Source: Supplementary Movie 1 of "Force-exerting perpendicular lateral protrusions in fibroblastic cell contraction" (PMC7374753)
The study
The authors culture fibroblastic cells on suspended nanofibre networks that mimic aligned extracellular matrix, and study the cells' shape, their edges and the forces they exert. The fibres also act as force sensors: bending of a fibre reports force on it.

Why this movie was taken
It is part of the basic description of cell behaviour on aligned fibres. Bone marrow-derived human mesenchymal stem cells (hMSC) are filmed live by phase microscopy, with no fluorescent marker and no drug treatment mentioned. The thin parallel polystyrene fibres (about 250 nm diameter, made 8–10 µm apart, fibronectin-coated) are fused to thicker supporting fibres (over 1 µm) spaced 350 µm apart. Single panel. Clock in hours:minutes:seconds, from 00:00:00 to 00:57:03; the frame interval of this movie is not stated. Scale bar 50 µm.

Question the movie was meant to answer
What does a cell on parallel fibres do along its sides, towards neighbouring fibres, and does the position or shape of those fibres change over time?

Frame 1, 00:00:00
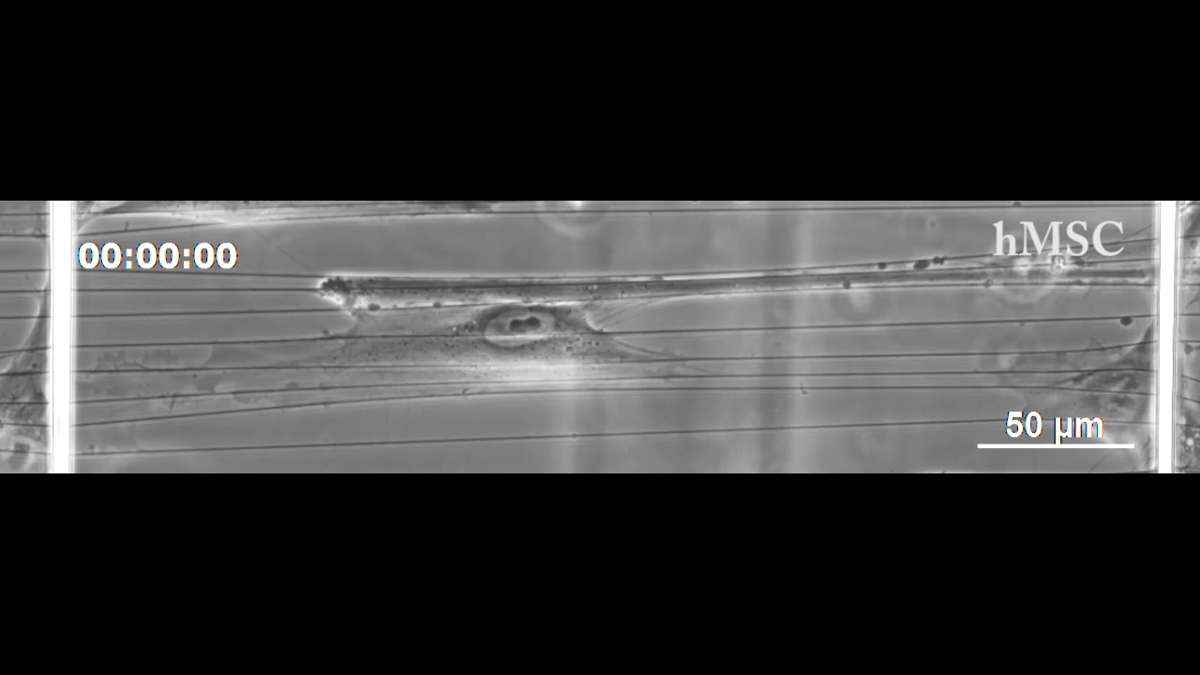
A single mesenchymal stem cell hangs in a suspended fibre network, held up only by fibronectin-coated fibres that its integrins can grip. In fibroblastic cells generally, actomyosin pulls through adhesions clustered along such fibres, while actin polymerisation pushes out new protrusions. The thin fibres are flexible and anchored to thick, stiff supports, so their inward bending reports the cell's force [PMC9443471]. The movie asks whether the cell sends protrusions from its flanks to neighbouring fibres, and whether attached fibres then move.

The cell is already well spread and elongated along the fibres, bridging several of them. Its oval nucleus, with dark nucleoli, lies among the fibres in a granular, organelle-rich centre, while thinner cytoplasm extends toward the lower flank. The edges at its two ends curve inward between fibres, as expected of a membrane and cortex under tension slung between adhesions. The long, narrow process along the uppermost fibres may belong to this cell or to a neighbour lying alongside.

The lower fibres converge toward the cell body and spread apart toward the supports; the edge fibre bows more than 4 µm from the straight line between its ends. That fits inward contraction, though uneven spinning or earlier loading could also explain this without an unloaded reference. Two very faint threads cross much of the gap between this edge fibre and the next free fibre, probably early lateral protrusions; the free fibre itself runs straight.

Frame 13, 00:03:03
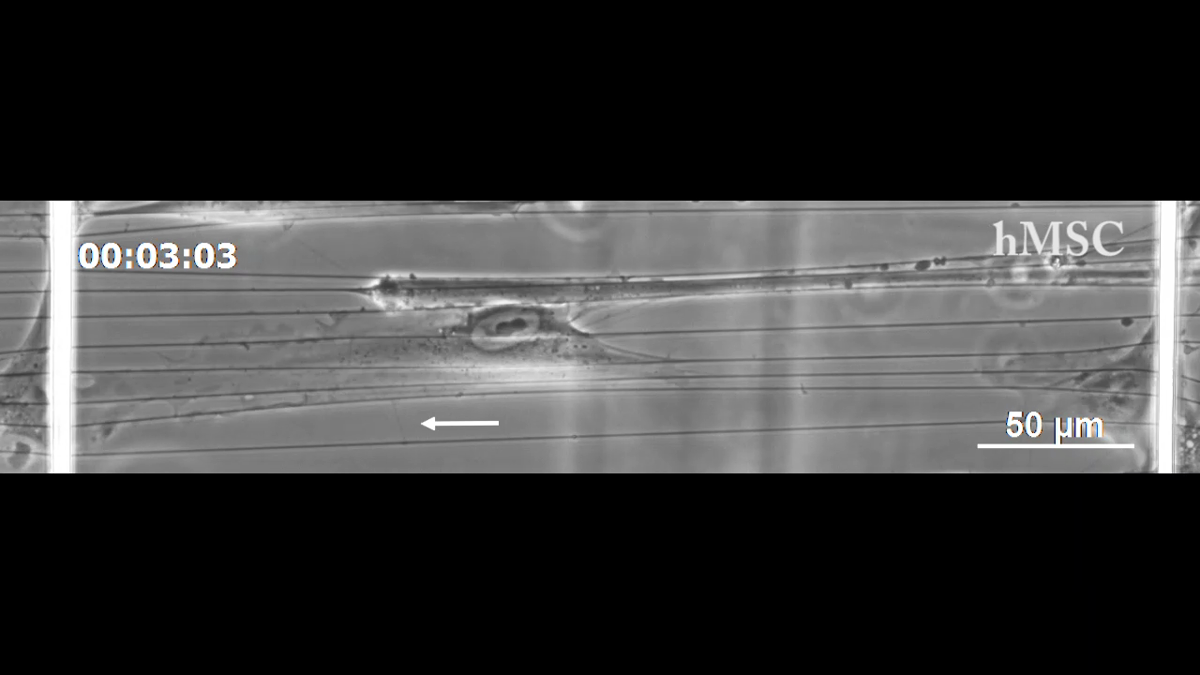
The cell is moving along its fibres: its nucleus, granular centre and concave trailing edge have all shifted about 4–5 µm in the same direction. On the leading side, thin cytoplasm has filled most of the gap between fibres where a curved edge stood before, leaving a small uncovered patch. Actin-driven spreading ahead and actomyosin contraction behind probably drive this.

The granular end on the uppermost fibres does the opposite, pulling back roughly 15 µm and leaving a tapered tail on one fibre. Such speed suggests adhesions letting go and stored tension recoiling. This opposite motion favours a neighbour's trailing end over a process of this cell.

A single fine thread now runs obliquely from the lower flank to the free fibre, near the authors' arrow, darker than the two faint threads seen at the start. It appears to reach the free fibre, but that fibre stays straight to within about 0.1 µm, so the thread is not yet pulling on it measurably.

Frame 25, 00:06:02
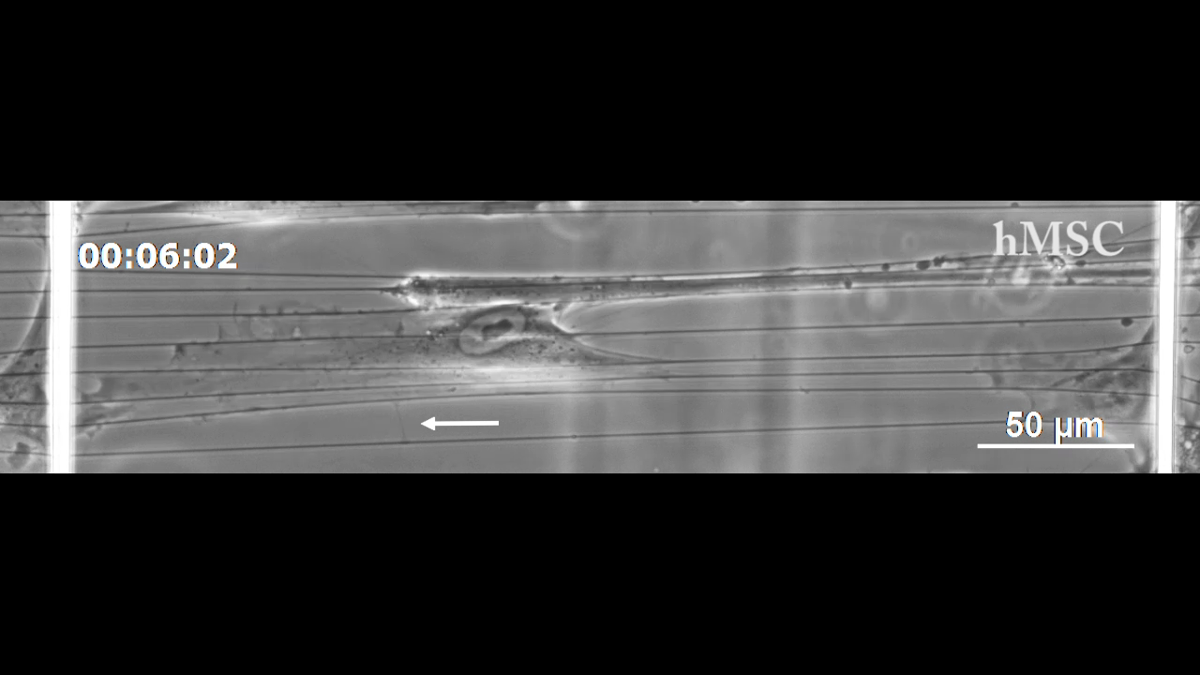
The cell keeps moving toward the side its thin sheet faces: the nucleus advances about 4–5 µm, tilting and elongating obliquely across the fibres, while the concave trailing edge follows by about 5–6 µm. Actomyosin contraction at the rear probably pushes and squeezes the nucleus forward. The small bare patch ahead of the nucleus is now largely covered. New dark patches in the thin leading cytoplasm are probably membrane ruffles, where actin-rich folds lift off the sheet.

The granular end on the uppermost fibres retracts another 10 µm or so the opposite way, somewhat less than before. Its bright, thick tip and short tail fit a contracting rear whose adhesions release progressively. Sustained opposite motion strengthens the idea that this is a neighbouring cell.

The thread from the lower flank persists, spanning the gap to the free fibre with a small dark foot where they meet. The foot suggests adhesion, but attachment remains unproven, as that fibre has not measurably bent.

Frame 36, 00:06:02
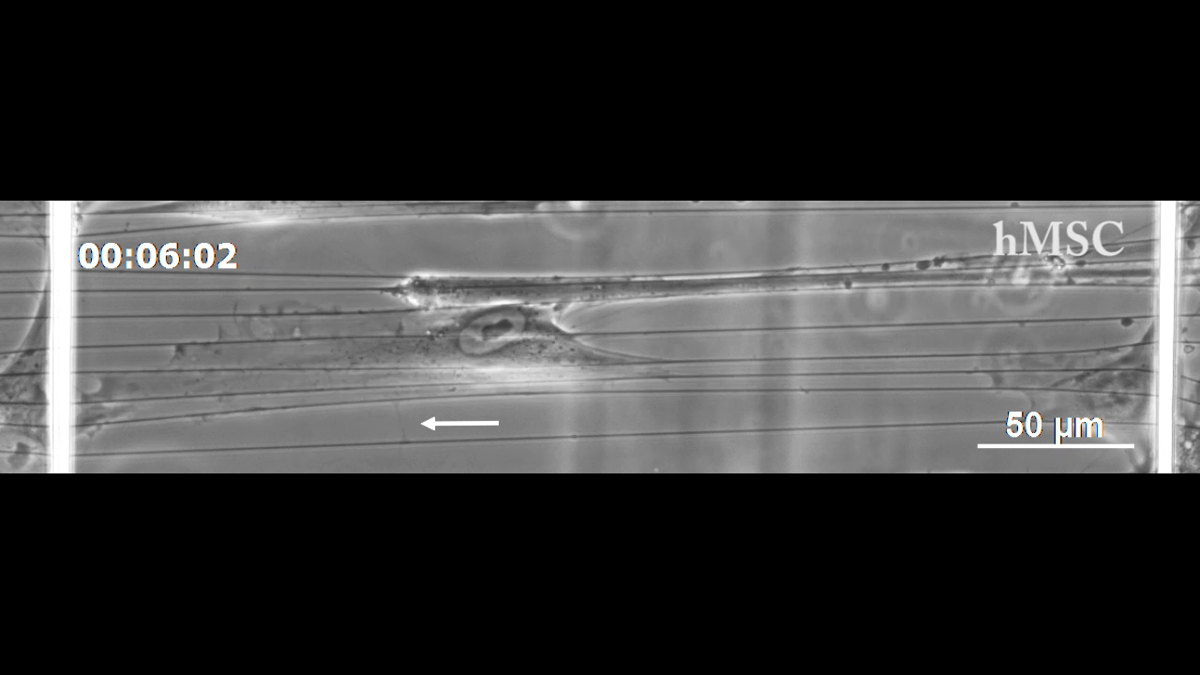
No biological time passes here: the clock stays at 00:06:02 and the cell, its neighbour and every fibre are unchanged. The authors are holding the movie on the thin lateral thread, so this stillness says nothing about whether the cell has paused or its forces are steady.

The held view shows the cell's thread running almost perpendicular to the fibres, from the fibre along its lower flank across a gap of roughly 13 µm. Such a slender projection is probably supported by a bundle of actin filaments, but phase contrast cannot show that. The free fibre still runs straight where the thread approaches it, so the cell has either not gripped it or is pulling too weakly to bend it visibly. The gap exceeds the nominal 8–10 µm spacing, which would fit the cell drawing its own edge fibre inward, although uneven fibre spacing could explain it equally well.

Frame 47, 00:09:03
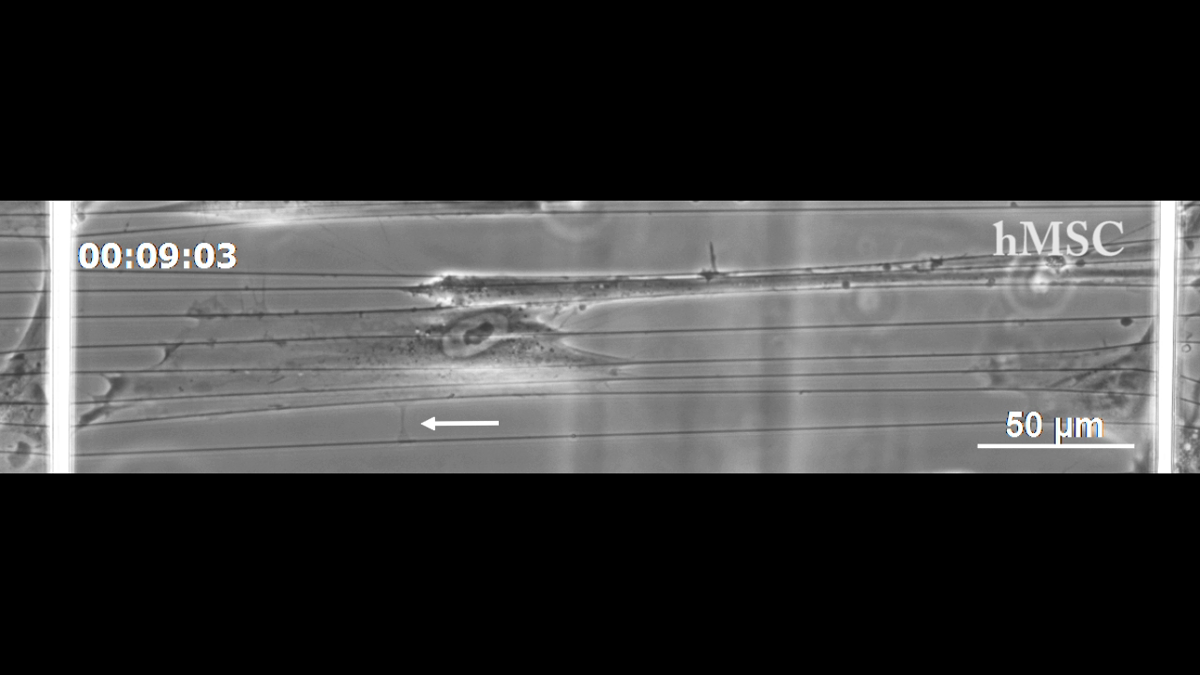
The cell's thread has become a distinct bridge: it is darker, runs continuously from the lower edge fibre to the free fibre, and widens where it meets each. The broader base suggests that cytoplasm and actin are reinforcing the thread, and the foot suggests adhesion. The free fibre now bows about half a micrometre toward the cell, most at the foot of the bridge. This shift is slight, but it is what a bridge that grips the fibre and has begun to pull would produce.

The cell body continues its migration. The nucleus advances roughly 5 µm, and the rear tail shortens behind it. Ahead, the dark ruffle-like patches lie farther forward, and curved front edges between fibres are thicker and sharper. One bare gap near the support has slightly widened, so the front is probably being remodelled fibre by fibre.

The neighbour's rear keeps retracting the other way, by about 8 µm, leaving a tapered tail. A new spike about 10 µm long stands perpendicular to its fibres; it may be another lateral protrusion, though its abrupt appearance also fits captured debris.

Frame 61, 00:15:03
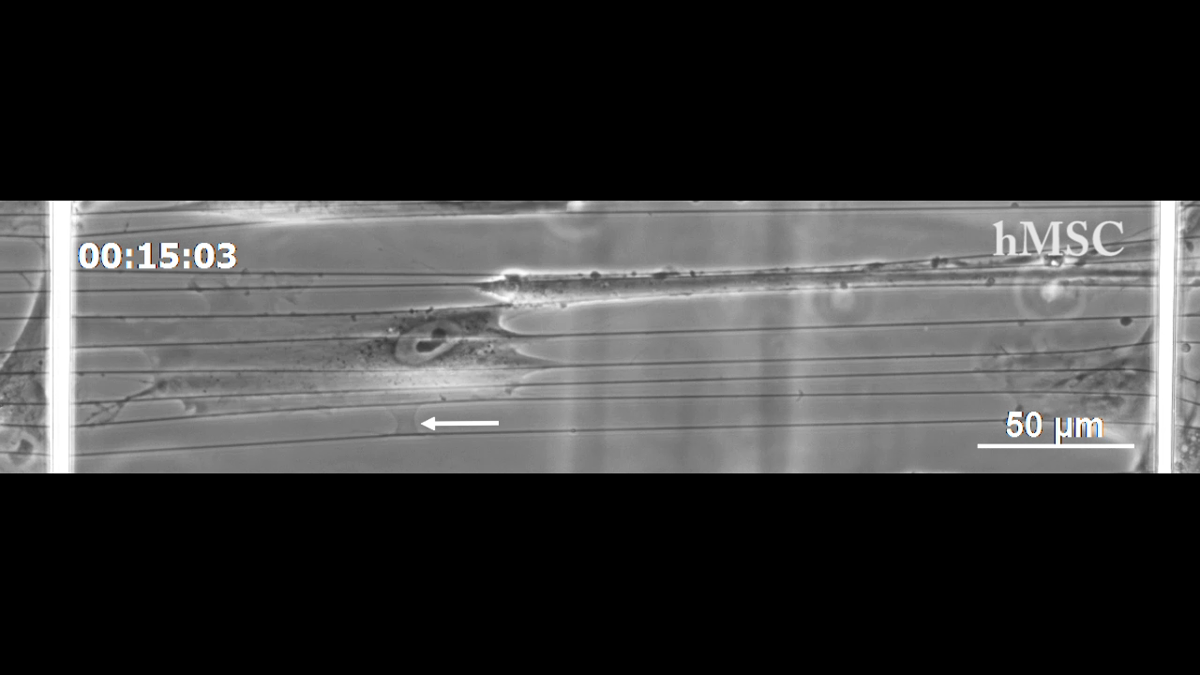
The cell is turning its lateral thread into a suspended sheet, and the sheet is pulling on the free fibre. By 00:12:03 both feet had flared into triangles, and now the single line is replaced by two inward-curving edges enclosing a thin band about 6 µm wide at its waist. Cytoplasm and branching actin probably fill in from the bases, while membrane and cortical tension curves the free edges. The free fibre's bend toward the cell grows to about 1.1 µm at 00:12:03 and 2.4 µm now, always deepest at the sheet while its ends stay put. The gap there narrows from about 13 to 10 µm, so the attachment is firm and contractile. A second, shorter stub appeared nearby at 00:12:03 but is no longer distinct.

The body speeds up: the nucleus advances about 15 µm and the rear retracts further, its longest lower tail mostly in the first three minutes, suggesting adhesion release. The lower front also withdraws, leaving a thin strand toward the support, so the leading edge is not simply advancing.

The neighbour's rear recedes about 20 µm. Its spike tilted, then disappeared, leaving its identity unresolved.

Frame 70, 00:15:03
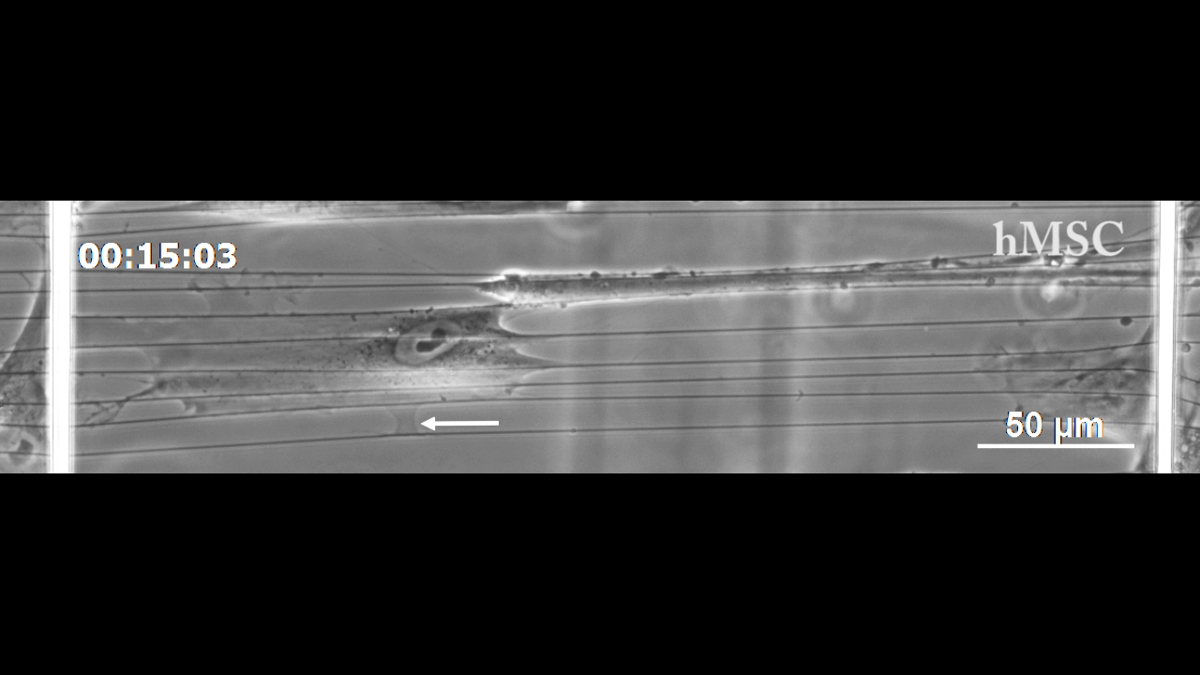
No biological time passes here: the clock stays at 00:15:03, and the cell, its neighbour and the fibres are unchanged. The authors are holding the movie on the new lateral sheet, so the stillness does not mean that spreading or migration has paused.

The held view shows the cell's sheet as a thin, organelle-poor band between its lower edge fibre and the free fibre, narrowest at mid-gap and flared at both feet. That shape fits a membrane and cortex under tension, anchored at each fibre. The free fibre slopes more steeply on the leading side of the sheet than on the trailing side, meeting it in a shallow bend about 2.4 µm deep. The same fibre ran straight when only a fine thread touched it, so uneven spinning cannot explain the bend. A bend deepest at the sheet is the signature of a local inward pull through that attachment.

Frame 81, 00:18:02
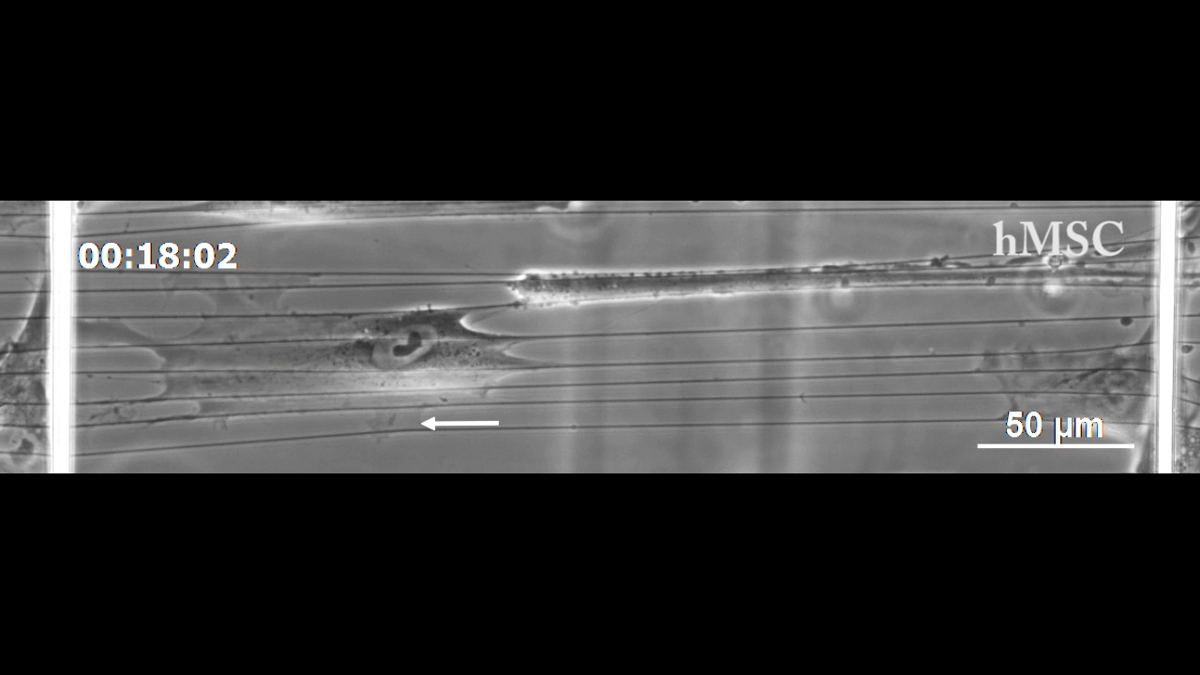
The cell is broadening its lateral sheet and pulling harder through it as the body migrates past. A curved trailing border still joins the two fibres where the band stood, while dark folds, probably ruffles, now lie in the gap up to about 15 µm farther toward the leading side. The free fibre's bend toward the cell deepens from about 2.4 to 3.7 µm, and the gap at the sheet narrows from about 10 to 7 µm. The edge fibre gives way too, moving about 1 µm outward, partly drawn by the sheet and partly because the contracting body is leaving that stretch.

The nucleus advances about 8 µm. Behind it, the uppermost concave edge retracts roughly 12 µm, faster than the next one down, so rear release is uneven between fibres. At the front, the ragged strand is less distinct and rounded bare gaps persist. Thin cytoplasm with curved edges also spans the upper fibres, suggesting spreading from that flank.

The neighbour's rear retreats about 8 µm and its taper becomes blunt, consistent with its last tail adhesion releasing.

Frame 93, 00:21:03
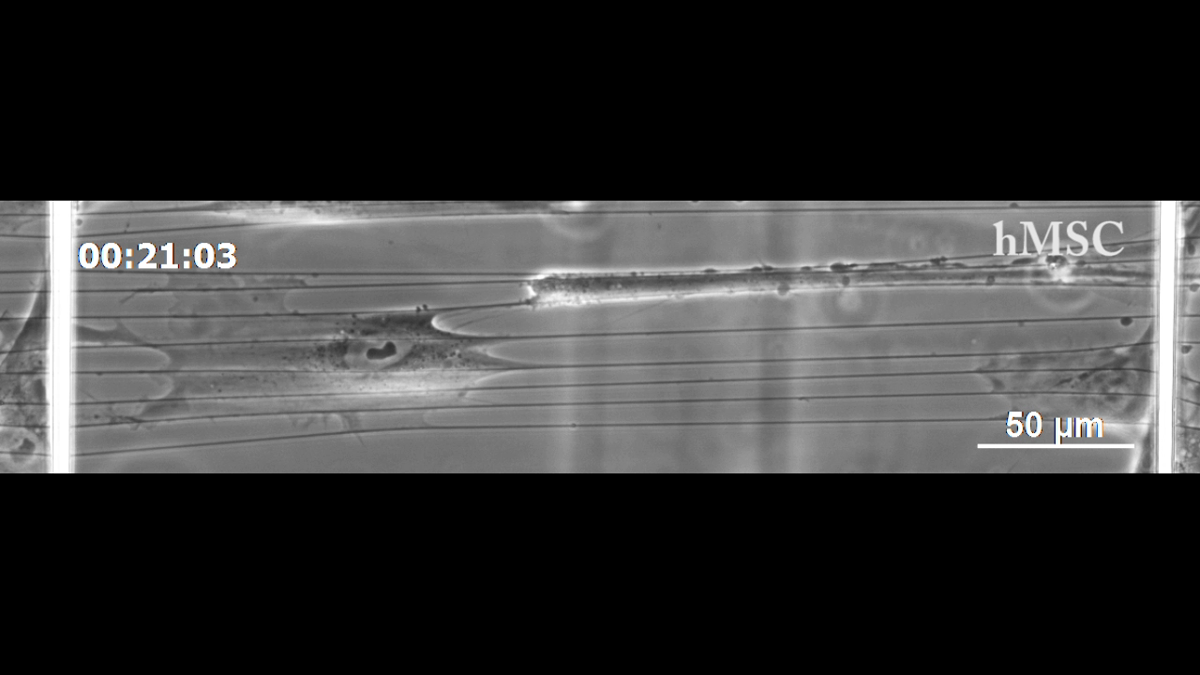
The cell has widened its lateral span into a broad sheet, and its pull on the free fibre is the strongest yet. A faint inward-curving border joins the two fibres on the trailing side, in nearly the same place as before. Folds and a rounded leading border lie some 20–25 µm ahead of it, so actin-driven spreading has been mostly forward along both fibres. The free fibre's bend toward the cell reaches about 4 µm, forming an obvious kink along the sheet, and the gap there has narrowed to about 6 µm, less than half its width when the thread first crossed. Such an inward pull probably comes from actomyosin contracting across the sheet.

The nucleus advances about 8 µm and the uppermost rear edge about 10 µm. At the front, thin cytoplasm has covered much of an upper bare gap, and ragged, branching protrusions now occupy the lower one, while the middle gap persists, so each gap advances independently.

The neighbour's rear recedes only about 4–6 µm, slightly slower than before; its blunt end may be gripping more evenly across its fibres.

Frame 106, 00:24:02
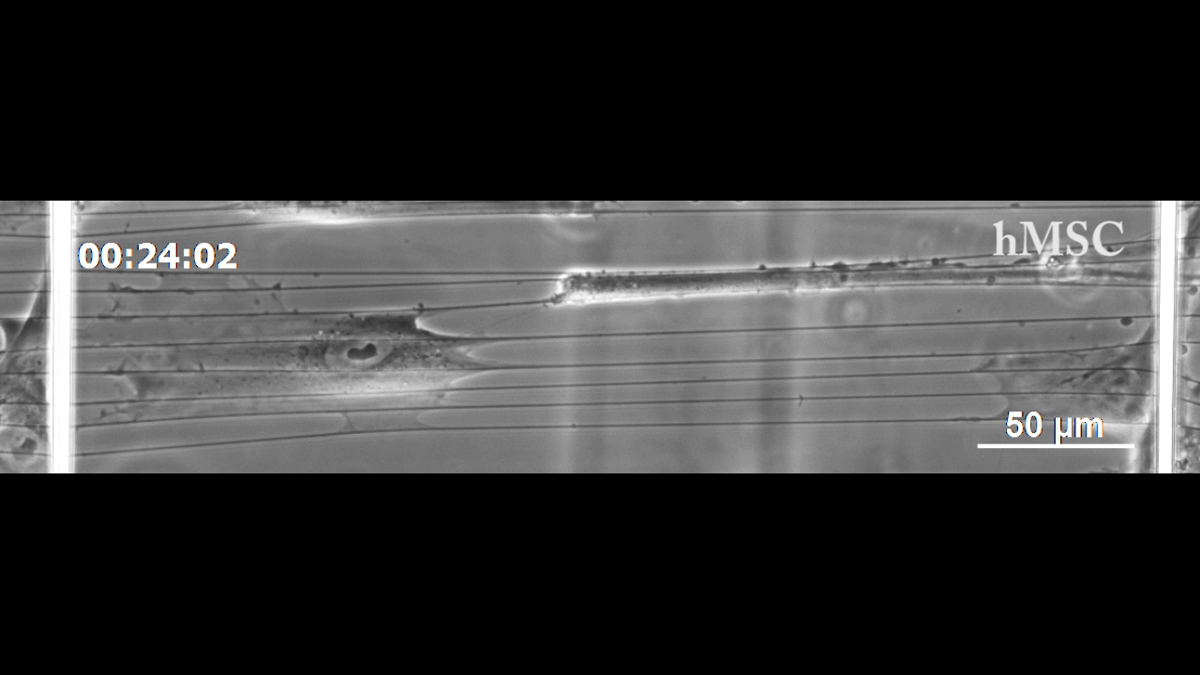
The cell has slowed its lateral spreading and is holding a tensed sheet between two fibres. Two smooth, inward-curving borders now bound it clearly, about 25 µm apart. The forward border stays near where the folds lay, so ruffling there has probably given way to a contractile, anchored edge. The free fibre remains bent about 3.8 µm toward the cell, slightly less than three minutes earlier, and its kink is spread along the sheet rather than sharp. The sheet's pull is therefore close to balance with the restoring tension of the fibre.

The body keeps migrating: the nucleus advances about 6 µm and the upper rear edges about 5 µm, now more evenly. At the front, the middle gap is no longer distinct, probably covered by thin cytoplasm, and the border of the lower gap has advanced roughly 10 µm. A faint oblique strand behind the upper rear edge may be a retraction fibre.

The neighbour's rear recedes about 9 µm, so its slight slowing was temporary.

